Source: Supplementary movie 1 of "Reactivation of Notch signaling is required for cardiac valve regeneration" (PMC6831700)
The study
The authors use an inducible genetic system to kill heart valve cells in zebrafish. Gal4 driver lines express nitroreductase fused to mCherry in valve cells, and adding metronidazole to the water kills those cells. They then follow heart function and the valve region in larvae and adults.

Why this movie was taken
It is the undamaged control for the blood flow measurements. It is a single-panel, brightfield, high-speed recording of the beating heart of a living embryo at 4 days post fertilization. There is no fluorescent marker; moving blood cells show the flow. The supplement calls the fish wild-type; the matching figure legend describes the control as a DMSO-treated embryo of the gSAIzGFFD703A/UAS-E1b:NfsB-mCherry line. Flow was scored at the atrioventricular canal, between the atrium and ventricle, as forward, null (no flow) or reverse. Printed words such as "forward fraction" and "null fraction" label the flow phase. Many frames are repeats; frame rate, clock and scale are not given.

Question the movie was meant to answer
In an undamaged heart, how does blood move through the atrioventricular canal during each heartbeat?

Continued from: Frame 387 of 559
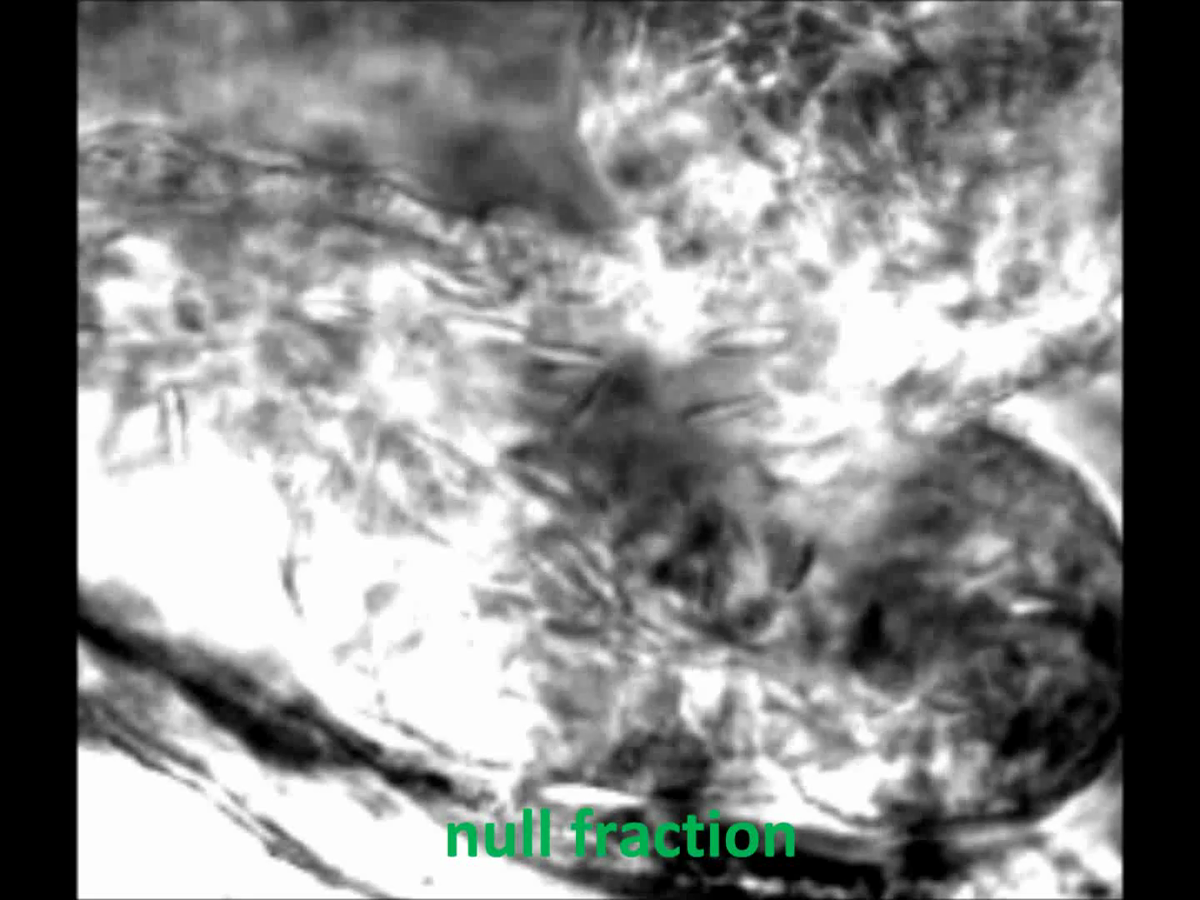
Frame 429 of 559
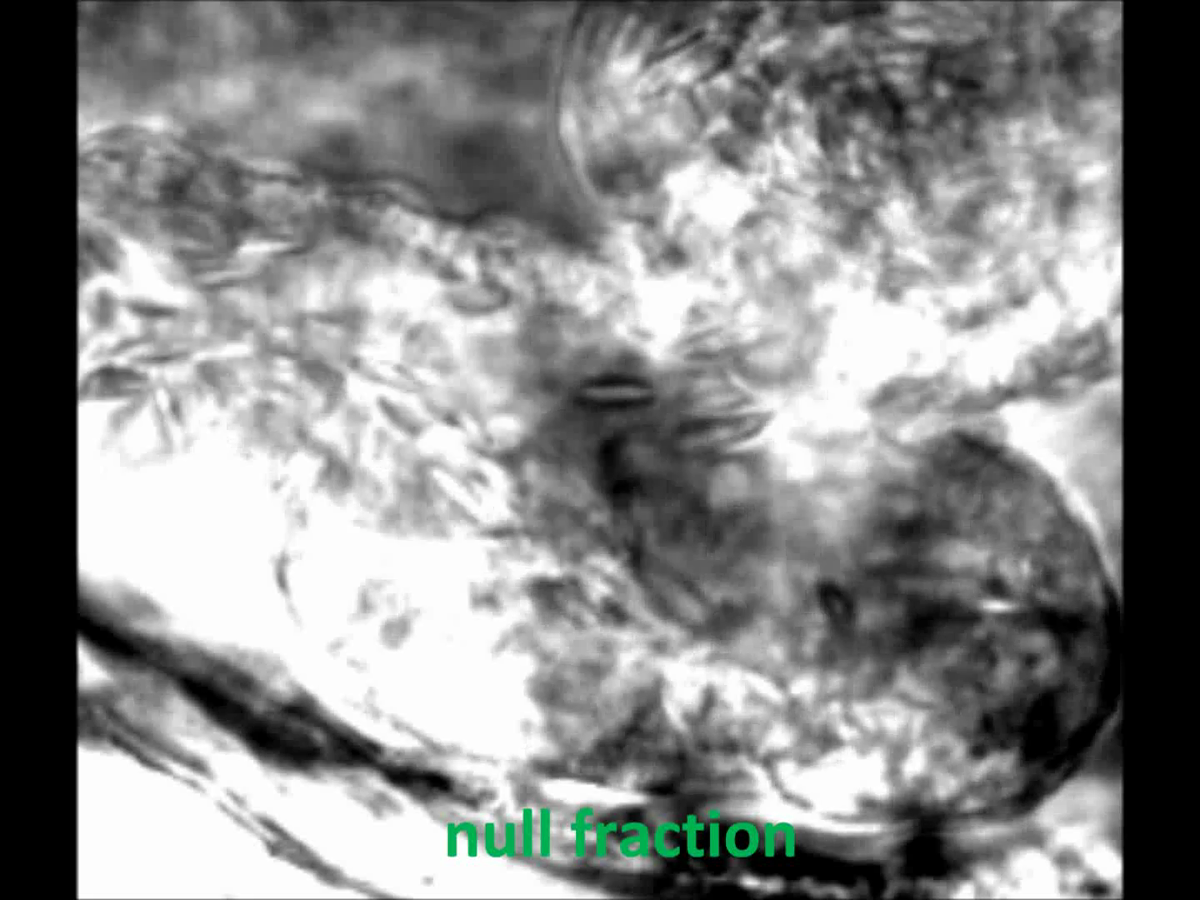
Ejection fades out in this interval. The dense pool keeps moving away from the canal during the first half, then slows to about the pace of the surrounding tissue. The shoulder and outer wall beside the canal still draw slightly inward, yet the thin edge on the far side has begun to drift back outward, so shortening is ending unevenly or the whole ventricle is being displaced.

An elongated cell near the canal margin can probably be followed as it drifts across the upper dense pool, away from the canal and faster than the tissue around it. It slows and becomes sharply outlined late on, in step with the pool. Its direction argues against backflow. In the far half, long arcs re-form briefly and then break into separate cells, so the earlier loss of streaks did not mark the final end of movement there.

No continuous column crosses the clear canal opening, consistent with a valve still holding, although plasma could cross unseen. The atrium keeps filling behind it: its margin bulges further outward and streaked cells line its inner side, with no inward movement to signal the next contraction.

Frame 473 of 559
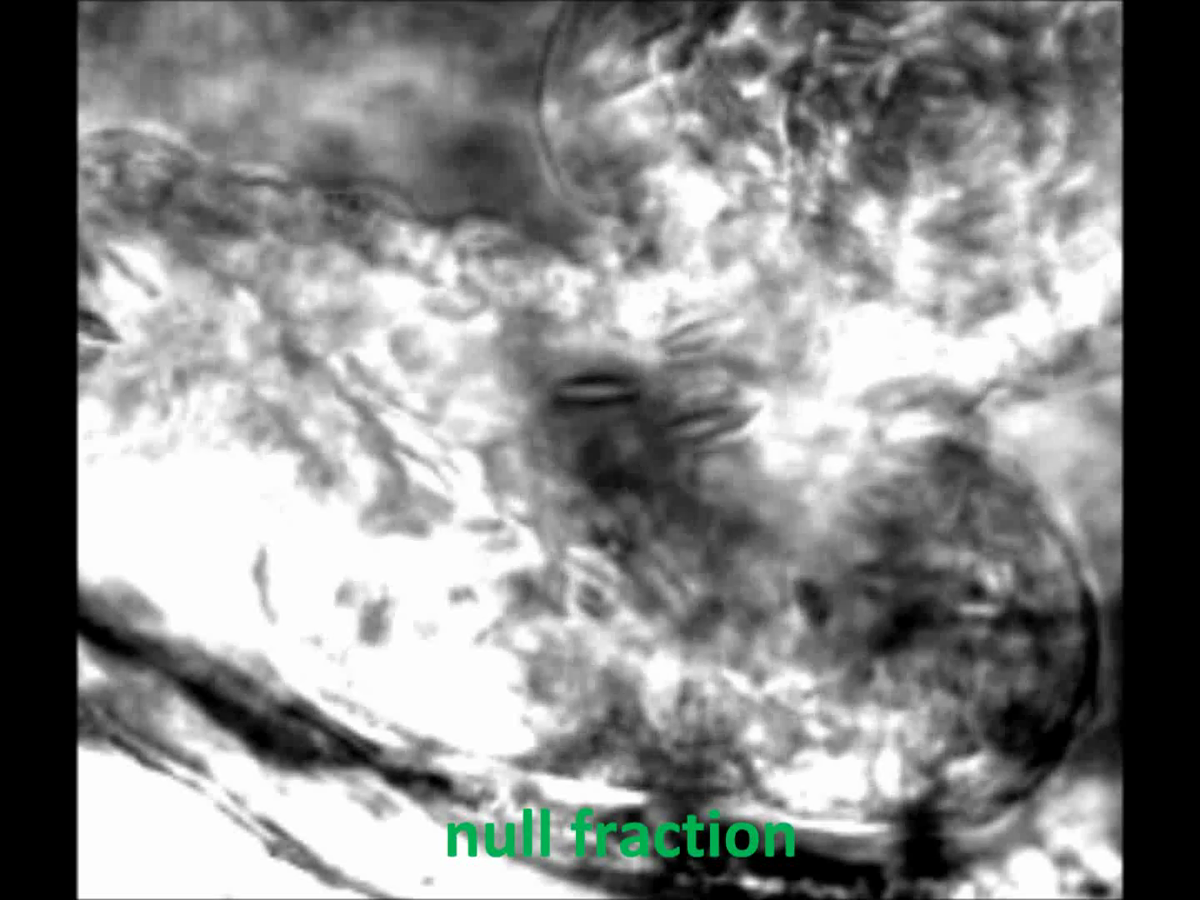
The ventricle is probably at the end of ejection: its remaining blood hardly moves relative to the walls, and the canal still carries no visible stream. Its outer wall beside the canal draws in further, but the thin edge in the far half shifts the same way and by a similar amount, so the ventricle's long span hardly changes. Much of this is therefore probably the whole ventricle being displaced, perhaps by the swelling atrium, and wall motion alone overstates shortening.

The elongated, sharply outlined cell, which had drifted away from the canal faster than the tissue, now moves only about as far as the walls and drifts back slightly at the end. It has stalled along with the blood around it, and nothing carries it toward the atrium. In the far half, streaks fade and a loose oblique chain forms late, showing residual blood movement.

The atrium keeps filling: its margin bulges outward in small steps, and from midway its cells rearrange into a wedge of streaks, probably venous inflow. Tissue flanking the canal shifts only gradually with the walls and no cell column crosses, consistent with a valve still holding.

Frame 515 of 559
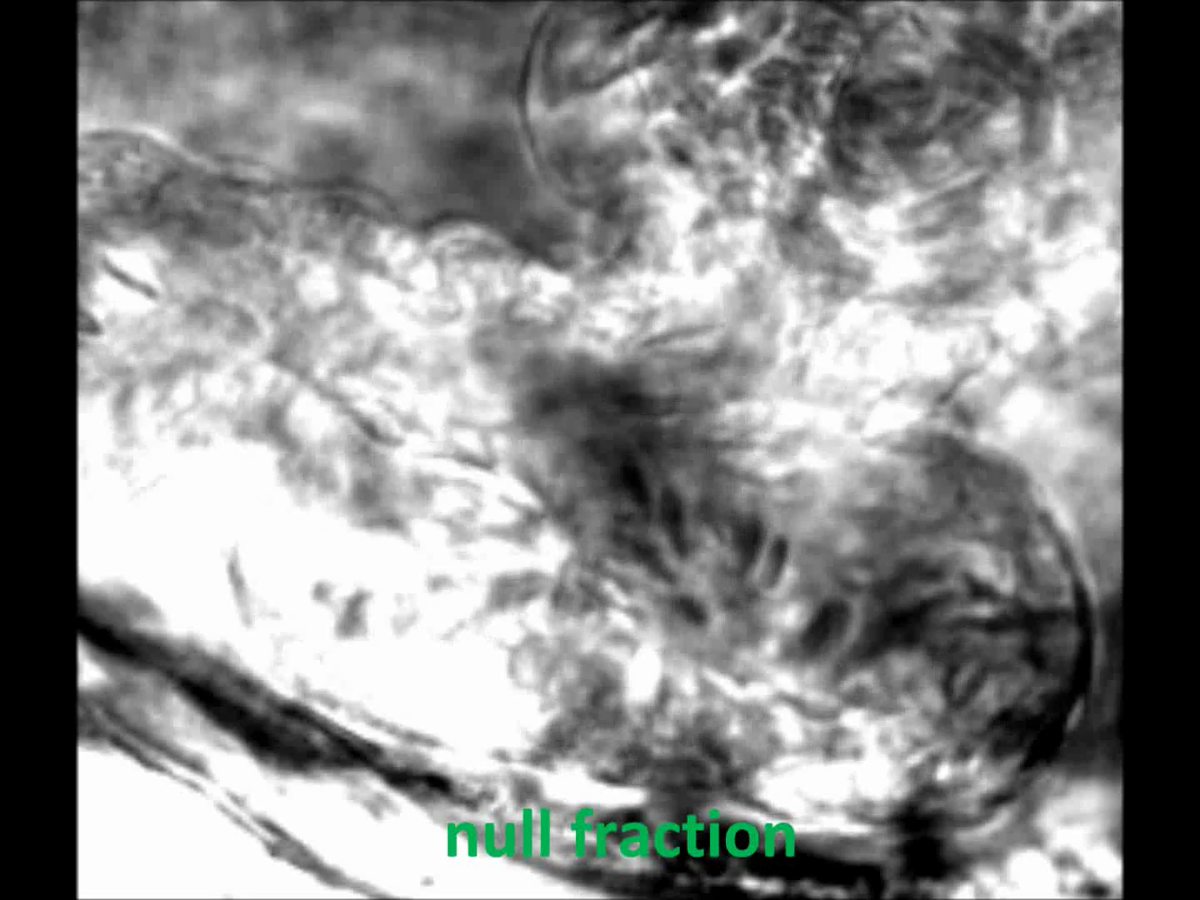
The ventricle appears to be passing from the end of ejection into early relaxation, with the canal still scored as null. The thin edge in its far half shifts away from the canal by more than the outer wall draws in, so the span between them lengthens slightly. That fits myocardium beginning to relax, although displacement by the swelling atrium could contribute.

Residual ventricular blood moves slowly. From early on, dark elongated cells sharpen at the lower edge of the dense pool, and a rounder cell between the pool and shoulder becomes distinct, consistent with little motion blur. The sharply outlined cell followed earlier fades almost in place, so its sharpness probably reflected focus rather than slowing.

The atrium keeps filling: its margin bulges further, and its cells curl into a whorl beside oblique streaks, probably venous inflow circulating. The clear canal gains faint texture late, with short streaks just beyond it. These could be tissue, leaflets or a few cells, but no column crosses, so opening is not shown.

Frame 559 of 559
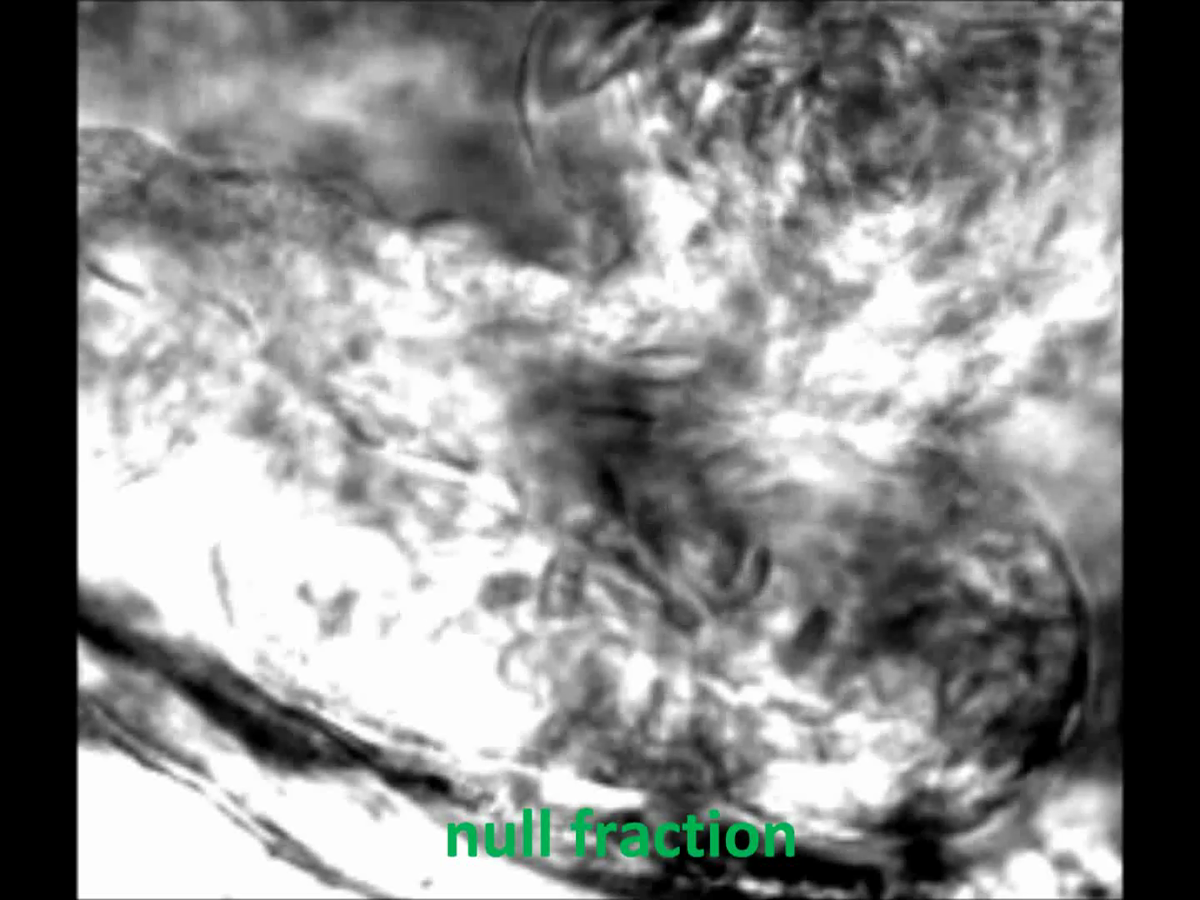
The ventricle is probably relaxing while the atrium, now well filled, approaches its next contraction; the canal is still scored as null. The thin edge in the ventricle's far half moves further from the canal while the outer wall barely shifts, which strengthens the case for relaxation. The dark elongated cells below the dense pool give way to a long oblique streak and a hooked band late on, so residual blood is being rearranged.

In the atrium, the whorl breaks up and cells align into oblique rows slanting toward the canal. The atrial margin has stopped bulging, and in the last part of the interval the cells at the canal's atrial entrance begin to creep toward the ventricle, faster than the tissue beside them. Fine streaks also fan across the canal's ventricular side. Falling ventricular pressure may be loosening the valve's seal, but no continuous column crosses, so opening is not shown.

The movie ends before another forward phase is labelled. In this undamaged heart, the labelled sequence is therefore atrium-to-ventricle forward flow, a brief reversal, then sustained null flow. Forward fills about 32% of the frames, reverse 6% and null 62%; the repeats are evenly spaced, so these relative lengths can be used, though no absolute time can.

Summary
In this 4-day zebrafish heart, the atrium fills the ventricle through the atrioventricular canal, and the ventricle then ejects that blood while valve tissue limits its return. Forward flow is labelled to frame 178. At first (1–47) cells already move into the ventricle although the visible atrial wall has hardly shifted; the ventricle is widening. Atrial contraction then accelerates, is fastest around 91–125 and is essentially complete by about 150, as the ventricle expands. Inflow turns around a dense resident pool. The stream stalls at about 173–177, and cells in the canal then move visibly back into the atrium (reverse label 179–212). This begins as the atrial wall starts outward and before the ventricle shortens. Tissue flanking the canal converges by about a third over the same frames. From 213 to 559, labelled null, the canal stays almost clear of cells. Ventricular blood moves away from the canal from about 230, fastest at 289–353, and this fades by about 429, probably spanning ejection, while the atrium refills. The ventricle's long span is shortest near 454 and then widens, probably relaxation. Frame 559 nearly matches frame 1, so the movie spans about one beat. Repeats are evenly spaced, so relative but not absolute durations can be read.

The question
Blood crosses from atrium to ventricle, then reverses briefly, then shows no visible crossing for the rest of the beat. The labels give about 32% forward, 6% reverse and 62% null. Forward direction is supported by following cells through the canal (1–85) and by opposite wall movements; at peak flow cells move too far between images to match individually. The reversal is directly visible, because canal cells stop and then move into the atrium. Null flow is reasonably supported by the nearly clear canal and by ventricular blood moving away from it, although cell-free plasma could leak unseen. An undamaged valve therefore limits backflow without abolishing it. In the paper's matching movie after valve-cell ablation, reverse flow is labelled for about 38% of frames. Leaflet contact was never resolved, and one beat from one fish cannot establish typical fractions.

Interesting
1. Filling may begin by ventricular relaxation before atrial contraction takes over. The ventricle's span widens from about 460, cells at the canal's atrial entrance creep forward by 537–559, and at 1–47 inflow proceeds with almost no visible atrial wall motion. Confidence is moderate to low, because most of the atrium is out of view. Simultaneous calcium imaging and flow tracking, with optogenetic atrial silencing, could test this.

2. The brief reversal may be driven by atrial relaxation and ended by the canal margins closing in. It starts when the atrial wall turns outward, while the ventricle is still at its fullest, and ends when the flanking tissues stop converging. Confidence is moderate for the timing and low for the cause. Chamber pressure recording with light-sheet imaging of labelled leaflets could test it.

3. Ventricular regions may shorten and relax at different times. The far-side edge moved toward the canal until about 350 and back from about 400, while the canal-side wall drew in until about 530. Confidence is low because the swelling atrium may displace the ventricle. Volumetric imaging of labelled myocardium with regional strain measurement could test this.

